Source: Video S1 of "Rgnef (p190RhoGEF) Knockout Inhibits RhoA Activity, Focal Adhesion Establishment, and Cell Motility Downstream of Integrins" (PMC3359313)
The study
The authors made mice lacking Rgnef, an exchange factor that acts on Rho-family GTPases, and isolated embryo fibroblasts (MEFs) from day 13.5 embryos. They compare knockout cells with cells from normal littermates in tests of adhesion, signalling and movement on fibronectin.

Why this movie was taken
It is the normal (Rgnef+/+) control of the scratch wound assay; a separate movie shows Rgnef-/- cells. The caption calls the cells primary MEFs. They were plated on fibronectin-coated (1 µg/ml) glass-bottom dishes, serum starved overnight, scratched with a pipette tip, washed, and filmed in growth medium with mitomycin-C (0.5 µg/ml), a drug that blocks cell division. Single panel, phase contrast, 10× objective, no fluorescent marker. One image every 15 min for 8 h (33 frames), played at 10 frames per second. No clock or scale bar is visible in the first and last frames.

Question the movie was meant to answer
How do normal fibroblasts on either side of a scratch behave over 8 h, and what happens to the cell-free gap?

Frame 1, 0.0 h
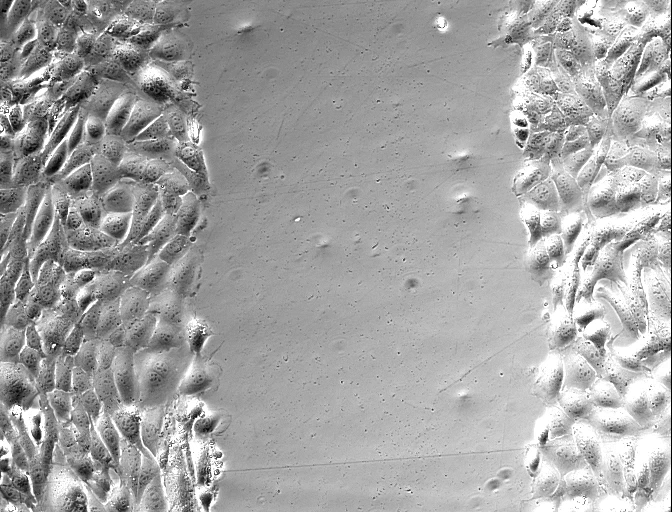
Two confluent sheets of primary mouse fibroblasts face each other across a strip just cleared by the pipette tip, and the question is how cells with normal Rgnef will recolonise it. Fibroblasts are known to crawl by pushing out actin-rich lamellipodia, gripping fibronectin through integrins in focal adhesions, and pulling the body and rear forward with actomyosin. Rac and Cdc42 mainly drive protrusion, while RhoA promotes contraction and adhesion maturation; Rgnef, as a Rho exchange factor, could tune that balance. Growth medium supplies serum cues after starvation, and mitomycin-C blocks division, so any closure should come mostly from migration and spreading.

At this moment the system is wounded but barely mobilised. The gap, nearly half the field wide, holds no spread cells, only debris and scratch marks. Behind the margins the cells are tightly packed, often polygonal or spindle-shaped, with no shared orientation toward the gap. Many margin cells are compact and phase-bright, so they are thick and poorly spread, probably from tearing and retraction. A few already extend thin, fan-like lamellae onto the bare surface, on both sides, which suggests that the first protrusions form soon after the loss of neighbours. Whether fibronectin survived the scratch evenly cannot be seen here.

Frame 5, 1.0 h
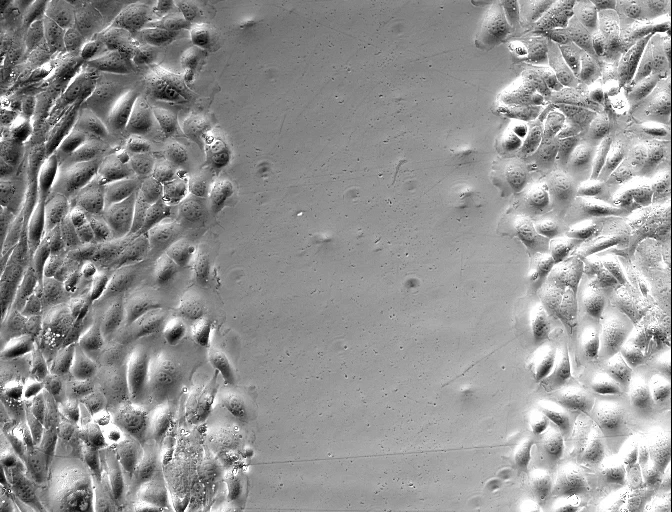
The wound edge has begun to crawl: within the hour, cells on both sides have spread broad, thin lamellae onto bare substrate, and the gap has narrowed by roughly one tenth. The left margin has gained about twice as much as the right. Protrusion was already visible in the first quarter hour and continued steadily, and several margin cell bodies followed their lamellae forward, so this is migration as well as flattening. Serum and loss of neighbours probably activate Rac at the free edge, while integrins gripping remaining fibronectin let actin push the membrane outward.

Progress is uneven. One compact, phase-bright margin cell on the left barely advanced while its neighbour moved out behind a wide fan. Some bodies lie parallel to the edge despite protruding from it, so polarity is incomplete. Farther back, the sheets are loosening into more distinct, thicker cell bodies, perhaps through serum-stimulated, RhoA-driven contraction, though phase contrast cannot show Rho activity.

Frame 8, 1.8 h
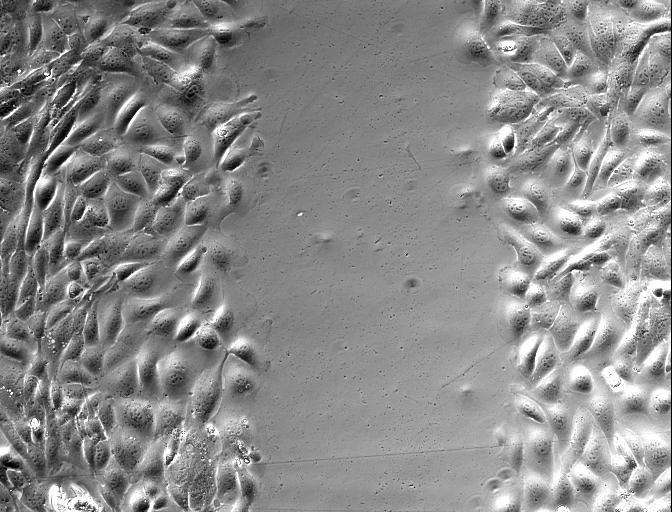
The margin cells are now turning protrusion into directed travel: bodies that lay along the edge are reorienting and being hauled forward, and the gap has lost roughly another eighth of its width, now about equally from both sides. In the lower left margin, a spindle cell spread a fan into the gap, then its body moved up behind it, leaving a thin strand to the cells at its rear. That front-to-back shape suggests Rac-driven protrusion ahead and RhoA-myosin contraction with slow adhesion release behind, though neither activity is visible.

Migration styles differ. Higher on the left, cells swapped broad lamellae for elongated bodies with narrow, pointed tips. On the right, cells that had lain along the edge advanced behind fans, while one extended cell's tip and body then barely moved, so protrusion alone does not guarantee progress. Some second-row cells also moved toward the gap without losing touch with the leaders, which suggests that the sheet follows as a loose group.

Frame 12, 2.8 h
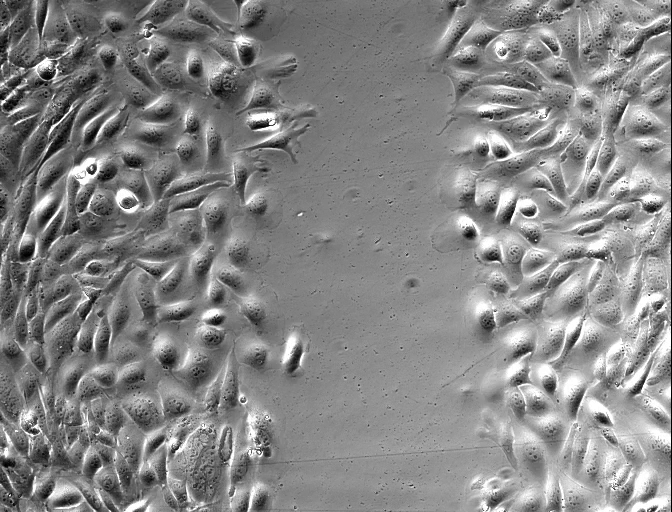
The gap has lost roughly another fifth of its width, and the right sheet, which lagged in the first hour, now advances about as much as the left. Its margin cells crawl steadily; one compacts its body behind a broad, rounded lamella, probably combining Rac-driven actin spreading with myosin contraction. Second-row cells move up behind the margin, so the sheet follows without opening large gaps.

The loose coupling between cells has a limit. The lower-left leader that trailed a thin strand has now separated completely, probably because forward traction overcame its rear contacts. It kept moving into the gap but became thick and phase-bright, lying parallel to the edge, so its spreading and polarity are not stable. Upper-left leaders extend forked tips, while an upper-right cell has a concave edge between pointed ends, suggesting contractile actin strung between adhesions.

Some cells within the sheets appear to divide despite mitomycin-C. Deep in the lower-left sheet, a very large rounded cell furrowed and became two bodies by about 2.2 h. Farther up, a spindle cell rounded into a bright, two-lobed body within 15 minutes, and a neighbour rounded beside it. The drug crosslinks DNA and slows S phase (PMC4278321), so these cells had probably already replicated their DNA.

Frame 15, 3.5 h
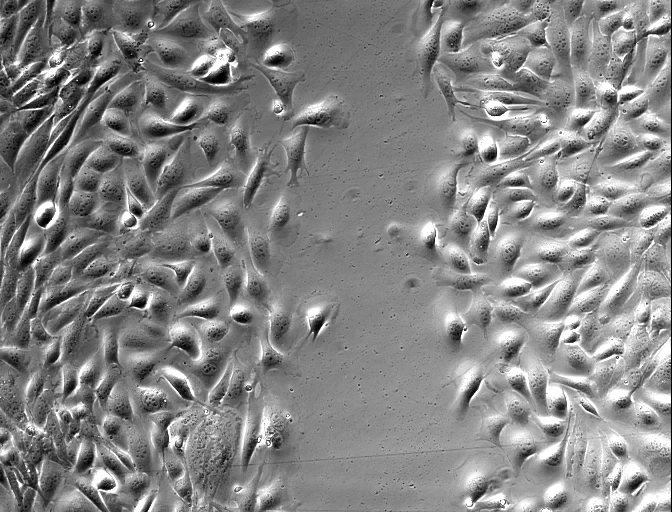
Both fronts are still crawling, and the gap has lost roughly another fifth of its width, but persistence and cohesion vary between cells. The detached lower-left leader has repolarised: it fanned out again and tapered at the rear, then travelled obliquely, partly along the wound. Renewed Rac-driven protrusion and rear contraction probably restored its axis without steady cell contact. A compact, phase-bright upper-left cell likewise moved forward within 15 minutes, then spread a lamella. Bare substrate is opening behind these leaders, so followers lag there, and a fork-tipped neighbour now points along the edge.

On the right, the leader with the broad lamella kept advancing, while upper cells became spindles along the edge and gained less.

Divisions continue in both sheets. The two-lobed left cell has become two flattening cells, and its rounded neighbour also split into two bodies. Just behind the upper-left margin, another cell rounded, blebbed strongly and then became two bodies. In the right sheet, a spindle cell rounded up and was two small, bright bodies within about 30 minutes. Repeated pairing favours mitosis over fragmentation, probably in cells already past the stage mitomycin-C blocks. A few divisions would add little to closure, which still comes mainly from migration.

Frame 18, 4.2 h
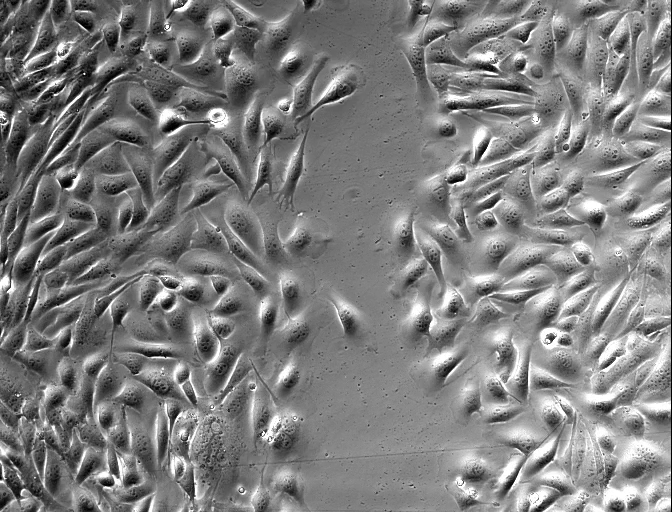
Both sheets are still crawling inward, and the gap has lost roughly another fifth of its width, with the largest gains along the middle and lower-middle right margin. There, margin cells advance together and spindle-shaped followers keep close behind, so traction at the edge and movement within the sheet remain loosely coupled.

The detached left leader has turned again: its lamella swung from the upper side to the lower gap-facing side, and a new tail tapers back toward the left sheet. It travels quickly but its heading drifts, probably because Rac-driven protrusion shifts around its edge without neighbours to bias it. An upper-left leader pulled its body forward on a long rear tail, suggesting slow adhesion release. Its fork-tipped neighbour stretched along the edge and closed little gap.

In the right sheet, the two small bodies from the rounded cell both persist and are darkening and flattening, which supports division. A separate neighbour beside them drew in its processes, then became round, bright and bubbly; strong contraction, mitotic entry or early death could explain that.

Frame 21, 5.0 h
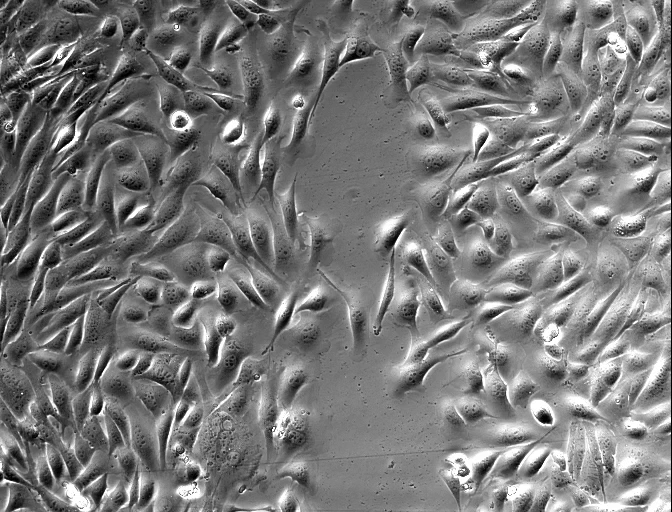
The opposing sheets have apparently made their first contact. The upper-left leader that was dragging a long rear tail kept crawling across, and within the last 15 minutes its front reached a right-margin cell, forming an arched bridge near the upper end of the visible wound. The smooth concave edges suggest contractile actin strung between anchored points. Whether stable cadherin junctions form, or contact inhibition turns the cells away, is not yet visible.

Elsewhere the gap is still closing, by roughly a quarter in the lower half and mainly from the right. Lower-right leaders advance on tapered tails with spindle followers behind, while a mid-right margin cell has become thick and phase-bright and its neighbour a thin spindle along the edge. The detached left leader has slowed: its body moved little while its rear process lengthened, and it now points along the wound.

The bubbly cell in the right sheet has stayed rounded and blebbing for about an hour beside the two small daughter cells, neither clearly furrowing nor breaking up. Newly rounded, bright cells in both sheets could be dying, contracting or entering mitosis.

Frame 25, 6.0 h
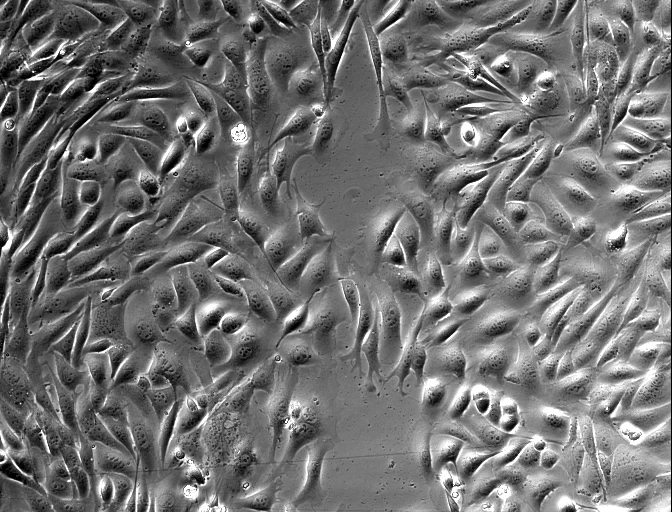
The gap is turning from one channel into two pockets, as a second meeting forms near its middle. A left-margin cell moved out behind the formerly detached leader and right-margin cells closed in, so the leader now lies in a cluster of elongated cells almost spanning the wound. Their forked tips point along the wound into the lower pocket. In contact inhibition of locomotion, Rac1 falls at the contact and new protrusions form away from it (PMC4761371), which could redirect these cells to free substrate. The lower pocket has lost roughly a quarter of its greatest width; the upper pocket's greatest width shrank less.

The first bridge did not zip shut: its arch drew up into a narrow V and its flanking cells stretched along the wound, suggesting contact without stable cohesion.

In the lower right sheet, one rounded cell became two-lobed and then two bodies; a neighbour blebbed, then apparently did likewise. Residual mitoses despite mitomycin-C are likely. The cell that had blebbed for an hour stretched back into a spindle by 5.5 h, so it survived. In the left sheet, by contrast, a cell that had stayed rounded turned granular and covered in bubbles at 6.0 h, which suggests death.

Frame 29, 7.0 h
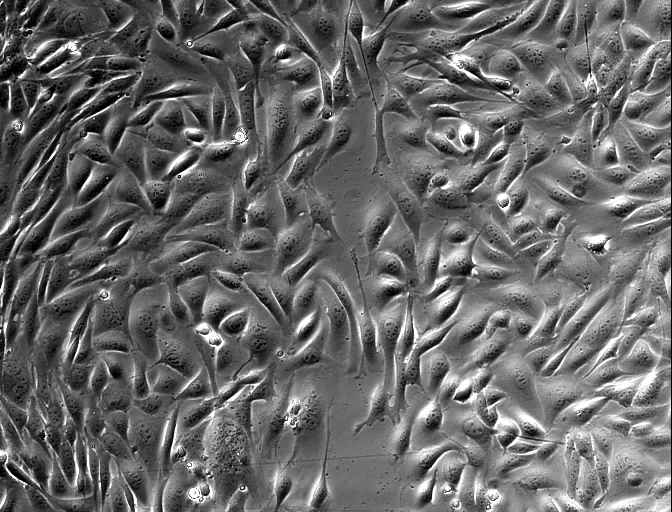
The wound is now closing as much by cells threading along it as by cells crossing it. In the middle cluster, slender cells have pushed their forked tips further into the lower pocket, and one draws out a long, thin process behind it, suggesting slow adhesion release. At the cluster's lower end, one fork-tipped cell has begun to swing toward the left margin. The neighbouring left cell curves parallel to the cluster. The middle meeting has not clearly sealed, so a narrow seam remains, consistent with weak cohesion and contact redirecting protrusion.

The upper pocket has lost about two-fifths of its open area. Left cells filled in beneath the old bridge, while the right flanking cell sent its process further down the gap. The lower pocket lost roughly a quarter, mainly from the right; on its left, a margin cell became a long spindle and moved mostly along the wound.

In the lower right sheet, the rounded pairs flattened and elongated, supporting residual mitosis over death. In the left sheet, another cell rounded at 6.8 h and was two bodies at 7.0 h, so the division block is incomplete. Rounding alone is not division, though: a bright cell higher in the right sheet stays round and apparently single beside a flatter neighbour, and the bubbled left cell remains a granular remnant.

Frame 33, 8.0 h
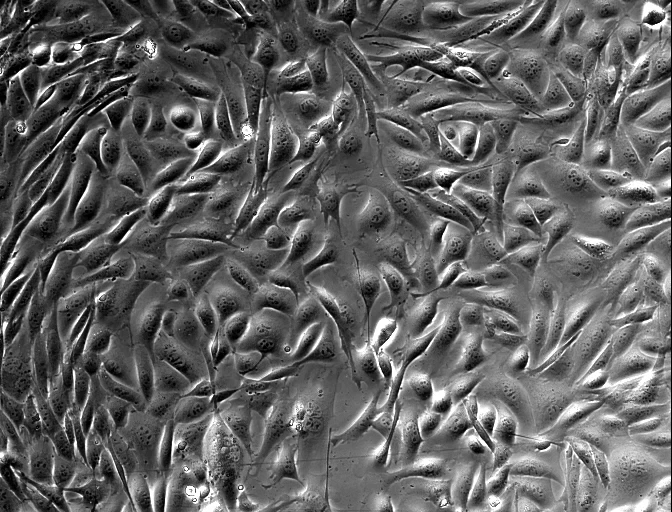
The sheets have nearly rejoined across the upper wound by 8 h, but a narrow lower pocket is still open, at less than a fifth of its starting width. Above, left cells moved beneath the old bridge and a right cell spread a broad lamella toward them, leaving what is probably thin cytoplasm and small clefts where open substrate had been.

In the middle cluster, right-side followers crawled over the long rear process, narrowing the seam; one cluster cell then became thick and bright, perhaps from contraction or mitotic entry. Below, the fork-tipped cell that had begun to swing sideways reached across the wound, quickly at first and then slowly, nearly touching the left margin. So contact does not permanently steer cells lengthwise. The lower-left spindle moved out of view, leaving a thin tail, consistent with slow adhesion release.

New rounding in the upper-left sheet could be residual mitosis, but closure still comes mainly from migration and spreading. Overall, these Rgnef+/+ fibroblasts cover about nine-tenths of the gap as loosely coupled individuals; this movie alone cannot show Rgnef's contribution.

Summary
These fibroblasts close the wound as loosely coupled, crawling individuals. Known machinery would be Rac-driven actin protrusion, integrin grip on fibronectin and RhoA-myosin contraction, though phase contrast shows none of these activities. At 0 h the sheets were packed and mostly unpolarised toward a gap nearly half the field wide. Margin cells on both sides spread lamellae within the first hour, the left further than the right. By 1.8 h their bodies were following, and the gap had lost about a fifth of its width. Second-row cells followed, but some leaders broke free; one turned repeatedly between 2.8 and 5.0 h. By 4.2 h the middle of the gap was well under half its starting width. The first apparent contact came at 5.0 h. By 6.0 h a second meeting had almost divided the gap into pockets, and slender cells pointed forked tips along it. At 8.0 h the upper wound was almost covered, a narrow lower pocket remained, and about nine-tenths of the gap had been filled. Probable residual divisions, from about 1.5 h onward, added some cells in the sheets, but migration and spreading did most of the work.

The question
The movie answers it clearly for this field. Fibroblasts from both sides move into the gap and nearly close it within 8 h, without sealing it completely. The 0, 1.8 and 4.2 h frames show both margins advancing; 6.0 h shows the middle meeting, and 8.0 h shows the upper wound almost filled and the lower pocket still open. Closure is uneven: leaders polarise, trail tails, sometimes detach, and turn, while followers fill in behind. Whether the rejoined cells form stable junctions is not resolved. In the study's Rgnef-/- movie, measured the same way, about two-fifths of a similar gap is still open at 8 h. That fits slower closure without Rgnef, but one field per genotype cannot establish a typical rate or a cause; quantified replicates are needed.

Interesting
1. Cells in the middle meeting turned lengthwise along the gap by 6.0 h, although one later reached across. Contact may suppress protrusion toward neighbours and redirect it to free substrate, as in contact inhibition of locomotion (PMC4761371). The turning is clear; the cause is uncertain. Track contacts with a Rac biosensor and perturb N-cadherin or Eph signalling.

2. Several rounded cells became two bodies between about 1.5 and 7 h, in both sheets, and some pairs then flattened, despite mitomycin-C. Cells may already have passed the blocked stage, or the dose may be incomplete. I am fairly confident these are divisions, but not every rounded cell divides: one blebbed for an hour and spread again, and another probably died. Use a histone reporter and EdU, with dose controls, and compare genotypes, because unequal division would bias closure.

3. Far behind the left margin, spindle cells lie in long, curved, aligned bands already at 0 h, and the alignment becomes more uniform by 8.0 h. Crowded elongated cells may align one another, or shared matrix may guide them. The alignment is clear; its effect on closure is unknown. Measure orientation and flow, image fibronectin, and vary cell density.

